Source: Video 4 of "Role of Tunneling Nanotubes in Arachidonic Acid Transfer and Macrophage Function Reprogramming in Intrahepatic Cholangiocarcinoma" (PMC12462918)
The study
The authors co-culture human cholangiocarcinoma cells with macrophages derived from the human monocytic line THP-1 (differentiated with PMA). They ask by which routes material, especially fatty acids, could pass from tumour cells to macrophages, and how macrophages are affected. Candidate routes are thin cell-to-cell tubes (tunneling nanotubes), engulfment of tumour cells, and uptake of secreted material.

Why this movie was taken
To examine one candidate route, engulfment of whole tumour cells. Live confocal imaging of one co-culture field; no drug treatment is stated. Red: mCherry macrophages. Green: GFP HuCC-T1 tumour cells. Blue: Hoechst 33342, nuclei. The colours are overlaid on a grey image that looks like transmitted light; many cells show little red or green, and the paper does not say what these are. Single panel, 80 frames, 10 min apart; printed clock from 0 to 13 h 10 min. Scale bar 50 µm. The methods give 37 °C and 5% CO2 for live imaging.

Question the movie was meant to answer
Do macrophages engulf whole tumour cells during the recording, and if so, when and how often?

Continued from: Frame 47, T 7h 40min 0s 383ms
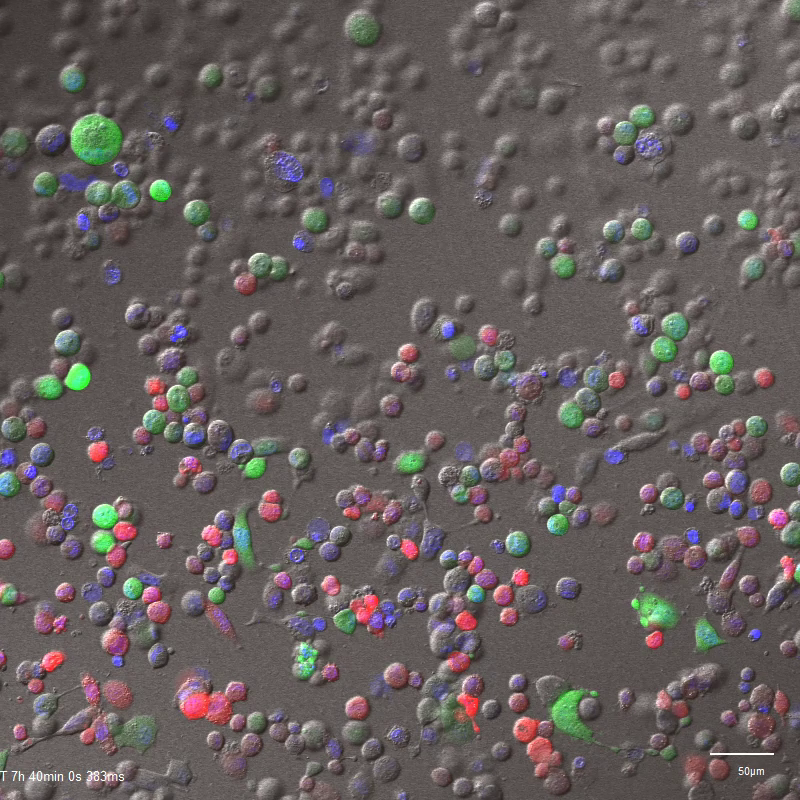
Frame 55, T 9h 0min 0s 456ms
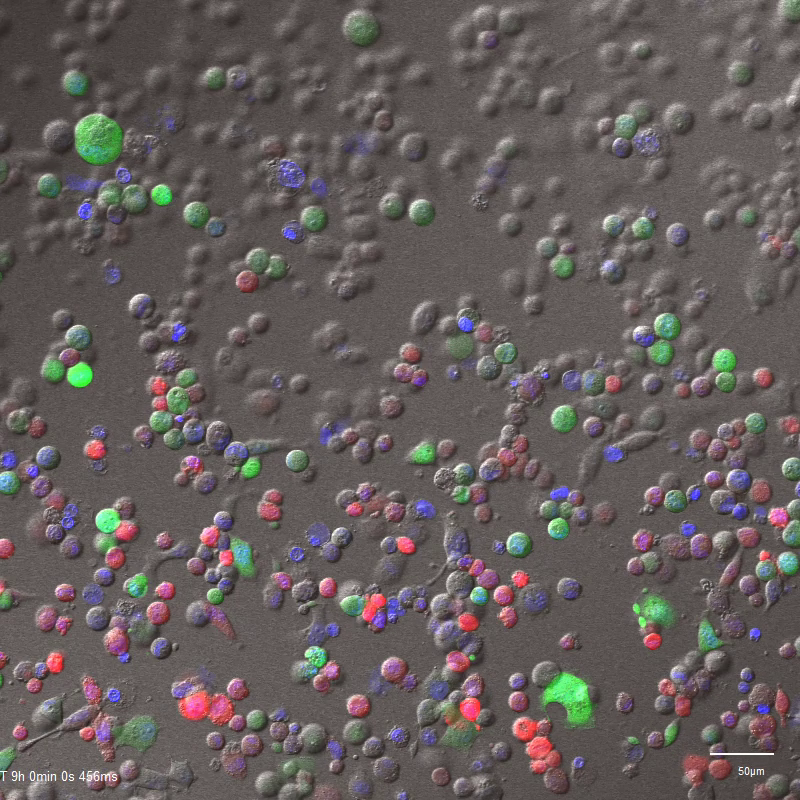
The dying GFP cluster now shows how GFP can vanish without a macrophage meal. The beaded mass stays in two lobes until about 8 h 30 min; 20 min later only one still carries strong GFP, and a granular, nearly GFP-free body lies beside it. The small mCherry macrophage remains alongside, enclosing neither. Membrane rupture leaking cytosolic GFP probably explains this.

The large GFP tumour cell uncups its round neighbour and re-spreads, so the crescent was passing contact, not engulfment. Its tail is no longer visibly continuous; GFP-positive pieces remain behind, consistent with rear detachment.

The unassigned cells' thin link was also temporary. By 8 h 20 min the tapered cell has rounded beside macrophages, while its partner curves, then extends a new tail. The macrophage over the dim GFP cell shortens its long process to a stub by 9 h while some mCherry still overlies the GFP cell; that cell remains visible outside it. I still see no whole-cell uptake.

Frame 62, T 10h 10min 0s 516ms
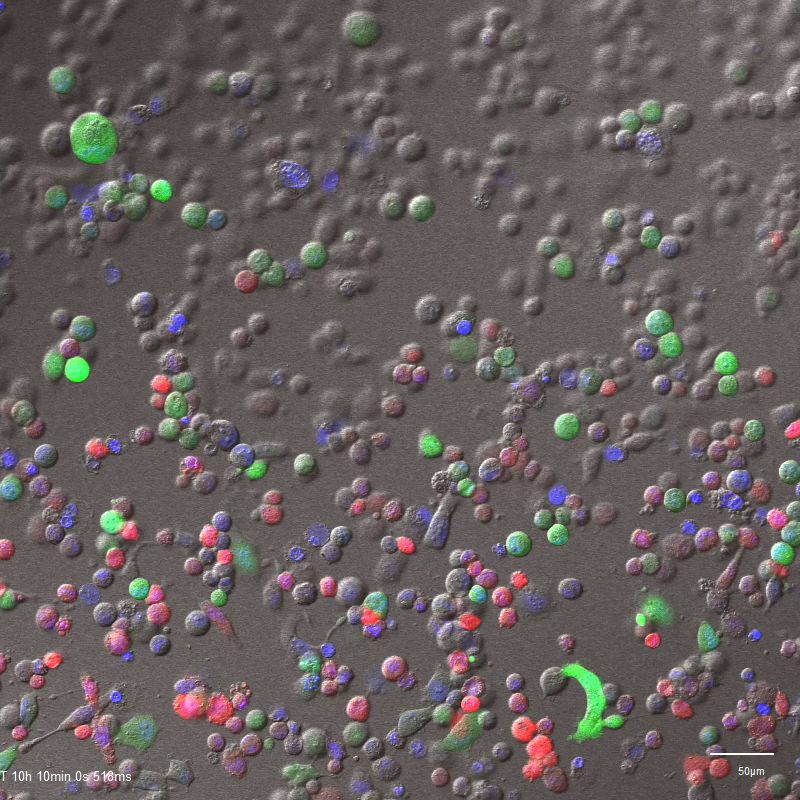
The large GFP tumour cell is reshaping again. Over the first 40 min its broad body narrows into a long, bright crescent and then holds that form, probably by contracting its sides while both ends stay attached. A smaller GFP cell crawls up and meets one end, while the nearby mCherry macrophages stay where they were.

The most ambiguous macrophage contact shows itself only when focus shifts at 9 h 30 min. A round GFP body appears against a large mCherry cell in a cluster, sharing part of its outline, and is hidden again 10 min later. The two cells probably lie at different heights; a GFP body inside the macrophage would need depth imaging to exclude.

A GFP cell pressed against another macrophage cluster stretches over the macrophages by about 9 h 50 min, then rounds up by 10 h 10 min with an mCherry cell flattened against its base. Its outline and GFP remain outside that cell, so this is tight adhesion or an early cup at most.

Nearby, an unassigned cell sends a thin, curved process toward this group; it could be a nanotube, but I see no cargo. A granular GFP body beside macrophages dims while its Hoechst signal persists, consistent with leakage from a dying cell. I see no confirmed whole-cell uptake.

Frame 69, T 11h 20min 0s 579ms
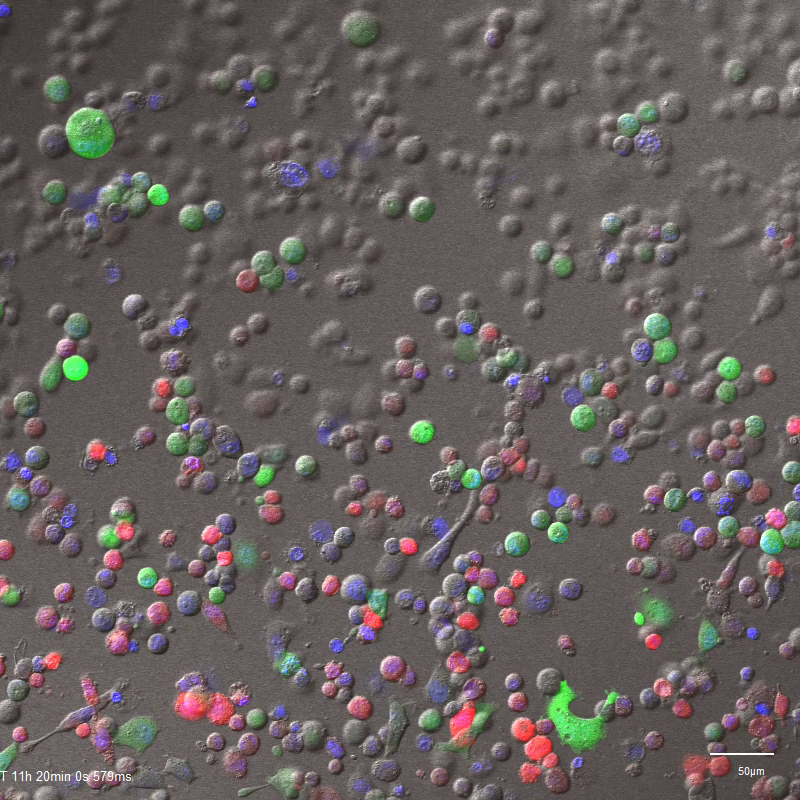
The large GFP tumour cell pulls itself apart and then reaches back. By 10 h 30 min its body gathers at one end while a thin arm stays anchored to a round unassigned cell. The arm breaks by about 10 h 40 min, leaving a GFP bead there, probably because contraction outpaced adhesion release. The body then re-spreads, showing GFP-poor holes that may be vacuoles or thin spots. By 11 h 20 min it has extended a new arm to that cell, where the bead is no longer separate, and a second arm past another round cell to a small, weakly mCherry-positive cell. I see no macrophage taking the bead.

The round GFP body at the large macrophage reappears when focus shifts at 10 h 40 min, in the same place, so it is a lasting association at a different height rather than a new event. In another cluster a GFP cell blurs behind an mCherry cell, but at 10 h 40 min it is visible beside it.

The GFP cell held against the flattened macrophage becomes narrow and angular but stays outside, so the suspected early cup did not progress. The curved process nearby loses its link to the unassigned cell, arguing against a stable nanotube. The club-shaped cell stretches a long tail that reaches GFP cells. I still see no confirmed whole-cell uptake.

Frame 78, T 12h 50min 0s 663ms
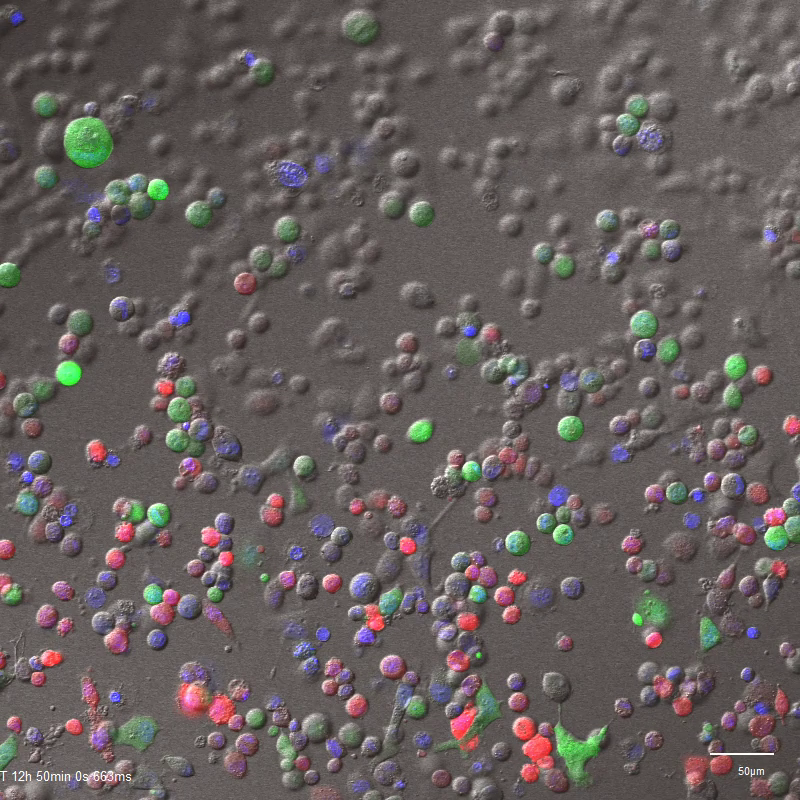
The large GFP tumour cell is pulling against two neighbours. It narrows into a bright crescent by 11 h 40 min, then contracts into a smaller triangle; focus changes make its dimming hard to interpret. Its arm to the round unassigned cell is already a fine thread by about 12 h and lengthens by 12 h 50 min, and that neighbour tapers toward it. The second arm becomes a thread with a GFP bead near the small, weakly mCherry-positive cell, and the bead later shifts back toward the tumour cell. These shapes suggest tension through adhesive tethers, but do not exclude nanotubes; I see no cargo reaching the mCherry cell. The macrophages beside the tumour cell do not close around it.

The club-shaped cell's body spreads away from the GFP cells as its tail thins to a thread, which fits a retraction fibre held at its far end.

Near macrophages, a granular GFP body loses its signal around 12 h while its lobed Hoechst signal persists, with no mCherry cell around it. Membrane rupture during death again explains this better than digestion. The GFP body at the large macrophage is faintly visible again at 11 h 40 min and then hidden. The GFP cell held against the flattened macrophage rounds somewhat, and the one under the long macrophage spreads into a triangle; both stay outside.

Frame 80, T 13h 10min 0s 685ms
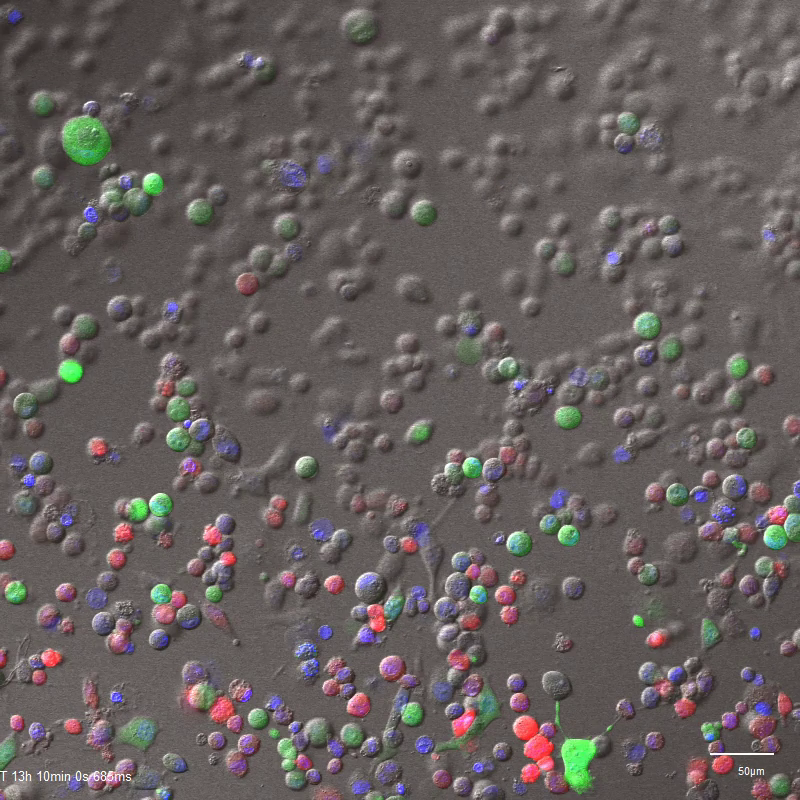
The large GFP tumour cell pulls its corners in while still tethered to its neighbours. Over 20 min its triangular outline becomes a blockier body that sits about 10 µm farther from them; its area hardly changes and its higher brightness at 13 h 10 min comes with a focus shift, so this is retraction of its arms rather than a strong overall contraction. One GFP-positive thread still reaches the round unassigned cell, and the beaded second thread still runs toward the small, weakly mCherry-positive cell. Both stretched as the body pulled back, so retraction fibres are likelier than nanotubes, though transfer is not excluded. The macrophages alongside do not enclose it.

The focus shift at 13 h 10 min again reveals the round GFP body at the large mCherry macrophage, now most clearly, with mCherry along part of its edge. It had shown in the same place at earlier focus shifts from 9 h 30 min, so it did not enter during these last frames. A tumour cell lying beneath or behind the macrophage is the simplest reading, but I cannot exclude that it is inside.

The shift also makes GFP fading elsewhere unreliable. Overall, I can confirm no whole-cell engulfment in 13 h, so it appears rare here, but single-plane imaging and weakly labelled cells could hide events.

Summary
Phagocytosis requires a macrophage to recognise, surround and seal in its target. Here, macrophage–tumour contact was common, but I saw no complete sequence. Most cells start round. Some GFP tumour cells spread within 40 min, but many cells stay rounded throughout, so adhesion is uneven. One large tumour cell migrates from about 1 h 30 min, meets two mCherry macrophages shortly after 2 h and leaves by 3 h 30 min. It repeatedly spreads and contracts, probably through actin protrusion and actomyosin pulling, and by 13 h 10 min remains tethered to two neighbours by thin GFP-positive threads. Other tumour cells also leave contacts: one rounds in a macrophage-containing cluster at 4 h 20 min and crawls out around 5 h. A GFP cell between macrophages forms a bar of chromosomes by 1 h 50 min and still holds it at 7 h 10 min, which looks like a stalled mitosis. Macrophages mostly stay rounded and clustered, although one extends and withdraws processes over a GFP cell. Meanwhile cells die: an unassigned cell blebs at about 2 h 20 min, one macrophage loses its mCherry at about 3 h and another beads at about 5 h 10 min, and a GFP cluster loses much of its signal between 8 h 30 min and 9 h.

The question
I can confirm no whole-tumour-cell engulfment, so I cannot give a time or frequency beyond zero confirmed events. The movie answers only partly: engulfment was not a common visible outcome of contact, but rare events are not excluded. Separation after contact (by 3 h 30 min, about 5 h) and a suspected cup that did not progress (10 h 10 min–11 h 20 min) argue against uptake there. Two apparent GFP losses have other explanations: the cell that faded by 2 h 40 min crawled away and was bright again from 5 h, and the cell lost at 5 h 30–40 min had already flickered with focal height. One association remains unresolved: a round GFP body at a large macrophage, visible only when focus shifts (9 h 30 min, 10 h 40 min, faintly 11 h 40 min, and 13 h 10 min). It is probably a tumour cell at another height, but depth imaging would be needed to exclude that it is inside. One focal plane, periodic focus shifts and unassigned cells could hide other uptake.

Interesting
1. Migrating tumour cells leave GFP-positive threads and pieces (2 h–5 h 30 min, 10 h 30 min–13 h 10 min). These could pass material to neighbours as retraction debris or migrasomes, which other cells can take up in other systems (PMC9023195). Here one strand was reeled back into its own cell. I am fairly confident they form, but saw no transfer. Membrane and lipid dyes, TSPAN4 labelling and 3D imaging at shorter intervals could test this.

2. Macrophages beside dying cells do not visibly clear them (7 h 40 min–12 h). Poor spreading, missing "eat-me" signals, weak phagocytic ability or the macrophages' own poor health could explain this. I am moderately confident of the observation, not the cause. Annexin V staining, pH-sensitive prey and apoptotic-cell or bead positive controls would help.

3. Cytosolic label can vanish quickly while nuclear material persists, in tumour cells (8 h 30 min–9 h, around 12 h) and in a macrophage (about 3 h). Membrane rupture could release tumour-cell contents, including lipids, without engulfment. Rupture is likely but unproven; a membrane-impermeant DNA dye, LDH release and labelled fatty acids, with and without death inhibitors, could test it.

4. A chromosome bar lasting more than 5 h suggests stressed tumour cells. Imaging light can prolong mitosis in other human cells (PMC10620154), so light and Hoechst might also affect phagocytosis here; I am confident of the bar, not of its cause. Fields imaged only at the start and end would test this.

